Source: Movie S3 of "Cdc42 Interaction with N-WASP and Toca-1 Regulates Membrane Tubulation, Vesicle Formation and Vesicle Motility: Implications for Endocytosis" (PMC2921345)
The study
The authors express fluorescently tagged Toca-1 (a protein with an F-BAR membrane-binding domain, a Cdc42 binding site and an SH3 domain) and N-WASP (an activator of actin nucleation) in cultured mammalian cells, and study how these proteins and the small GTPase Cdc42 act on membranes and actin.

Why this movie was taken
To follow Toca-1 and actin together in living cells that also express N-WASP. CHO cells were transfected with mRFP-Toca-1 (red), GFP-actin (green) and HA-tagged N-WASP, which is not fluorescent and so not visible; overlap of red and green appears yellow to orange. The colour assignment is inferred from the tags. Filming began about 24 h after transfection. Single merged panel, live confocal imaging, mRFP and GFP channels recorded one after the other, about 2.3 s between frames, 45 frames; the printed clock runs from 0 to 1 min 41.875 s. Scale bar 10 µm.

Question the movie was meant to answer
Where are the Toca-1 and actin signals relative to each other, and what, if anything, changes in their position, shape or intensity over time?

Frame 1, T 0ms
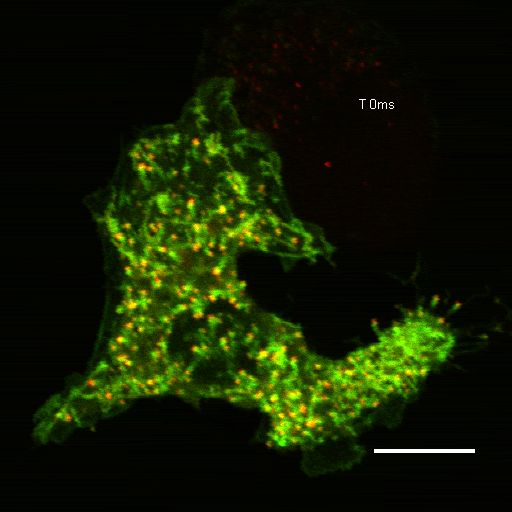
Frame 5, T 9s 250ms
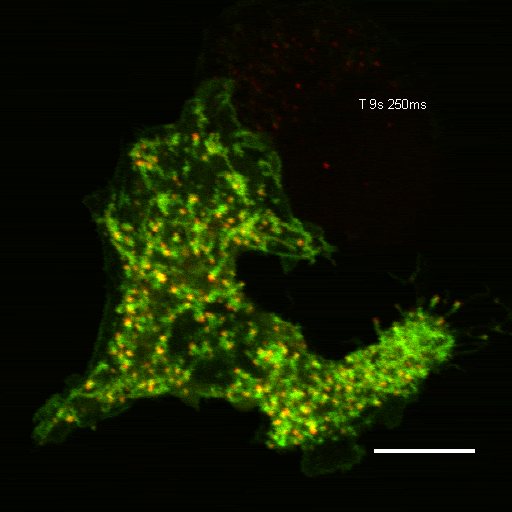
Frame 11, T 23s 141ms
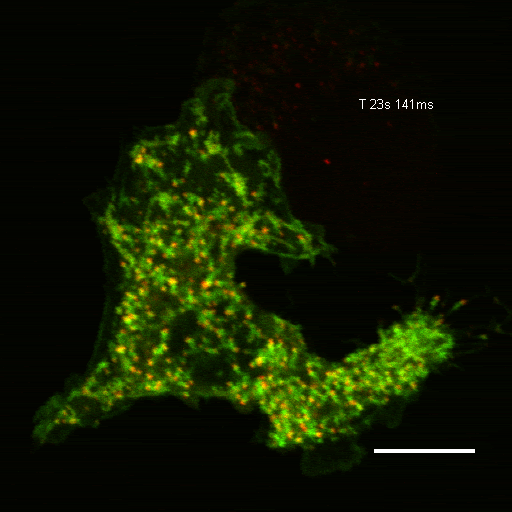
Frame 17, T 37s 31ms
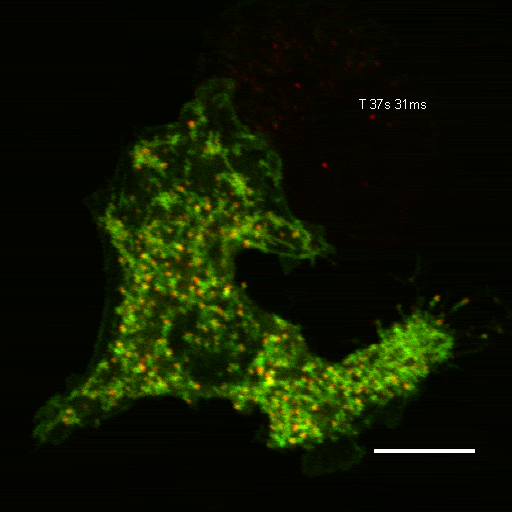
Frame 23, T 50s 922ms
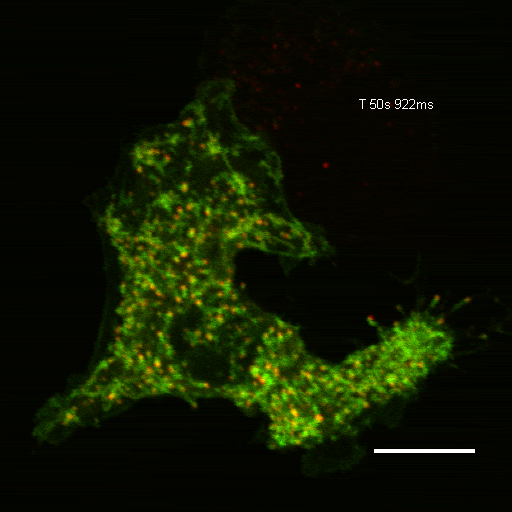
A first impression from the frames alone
Toca-1 puncta travel as comets, with Toca-1 in front and actin behind. Seen: the bright punctum advances for about 25 s at roughly 0.07-0.08 µm/s (earlier notes), directly away from its actin tail, and the tail's far end hardly moves. A smaller comet runs beside it on its own heading. Known: N-WASP and Arp2/3 on a membrane can build a propulsive actin tail. Inference: Toca-1 marks the nucleating membrane and makes it motile. The background predicts that Toca-1 and actin meet, but not that the structures move in this polarised way.

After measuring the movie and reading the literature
Vesicles moving with actin tails behind them
In one filmed cell, the faster Toca-1-marked vesicles glide with actin trailing behind them, a real behaviour that the source paper already reports, draws and tests with an actin drug.

Untested first: no simultaneous capture, no Arp2/3 block and no actin movie without N-WASP is available, so this movie shows polarity, not cause.

The cell is full of small Toca-1-positive bodies, some of which move like rockets. The punctum singled out by the first reader travels at 0.07 µm/s with Toca-1 in front and actin about 0.3 µm behind. A kymograph shows actin left behind and fading. Two details were wrong or incomplete: the tail's far end is nearly still only for about 15 s, and the smaller comet converges on the larger one's tail.

Red and green were recorded in turn, so a moving body could look split. Indeed a pure one-frame lag gave 83 % 'behind', like the real 84 %, so that fraction proves nothing alone. Shifting green by a full frame is the stronger test: actin was behind in 123 of 134 fast straight tracks, and still in 121 of 134 after the shift; the offset vanished only after about 5 s. Eleven tracks do not fit.

The rule should not be stretched. Fast straight windows are 154 of 3,221, or 517 of 1,918 with longer windows. Medium-speed tracks show actin behind in 550 of 734 and slow ones in 368 of 618. Without selecting for speed, puncta next move away from their actin in 1,531 of 2,444 windows, 63 % against 50 % by chance, or 69 % with a tighter radius. This is a tendency across the cell and strong only among fast puncta.

The best explanation is propulsion by actin assembled through N-WASP. Causal support is the paper's: cytochalasin D nearly stops motility, CRIB and GBD abolish it and N-WASP H208D slows it. Toca-1's own part is open: its Cdc42-binding and F-BAR mutants still move, its SH3 mutant makes no vesicles, and the authors ask for further work. Arp2/3 is inferred. Hence the observation is confirmed and the interpretation partly supported.

None of it is new. The paper says that vesicles moving at about 60 nm/s have an actin comet emerging behind the direction of movement, cites this movie, and draws one over 23 s in Figure 1C. Similar N-WASP-dependent comets on endocytic vesicles are known from Lowe syndrome cells. Movies S1 and S2 lack actin. What I add is a count with a timing control in one cell.

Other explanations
1. Sequential-capture artefact. For: in a check a pure one-frame lag gave 83 % behind, as high as the real 84 %, so that fraction alone proves nothing. Against: 121 of 134 tracks remain after a full-frame shift; the offset needs about 5 s to vanish; extended tails are visible in single frames. As full explanation about 2 %; it may inflate offsets in part.
2. Registration or colour shift. Against: at most 0.15 px, and all headings alike. Below 1 %.
3. Motor transport trailing an actin cloud. For: microtubules were not tested. Against: actin is left behind and fades; cytochalasin D stops motility. About 4 %.
4. Sliding along pre-existing actin. For: crowded field. Against: little actin ahead of the main head. About 3 %.

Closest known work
Nearest: PMC2921345 (opened; source): same movie, same comet, speed and reading; left as new is only the population count with a timing control. PMC4358339 (opened, passages): N-WASP- and Arp2/3-dependent actin comets on endocytic vesicles; same kind of structure, but caused by OCRL loss with SNX9 on the vesicles, not Toca-1/N-WASP expression. PMC2744924 (opened, keyword passages): TOCA proteins in endocytosis; no comet in the passages read. PMC3236215 (not opened, abstract only): comets induced by Listeria or PI4P 5-kinase.

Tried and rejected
Drift, misregistration and repeated frames: rejected. Sequential capture: rejected as full explanation. A check's lag sweep and averaged profile treated 6-frame windows as 4 and are discarded; its single-vesicle kymograph stands. My earlier claim that comets are the general mode of movement in this cell is withdrawn: fast straight windows are a minority and slower puncta show weaker polarity. S1 and S2 cannot test actin.

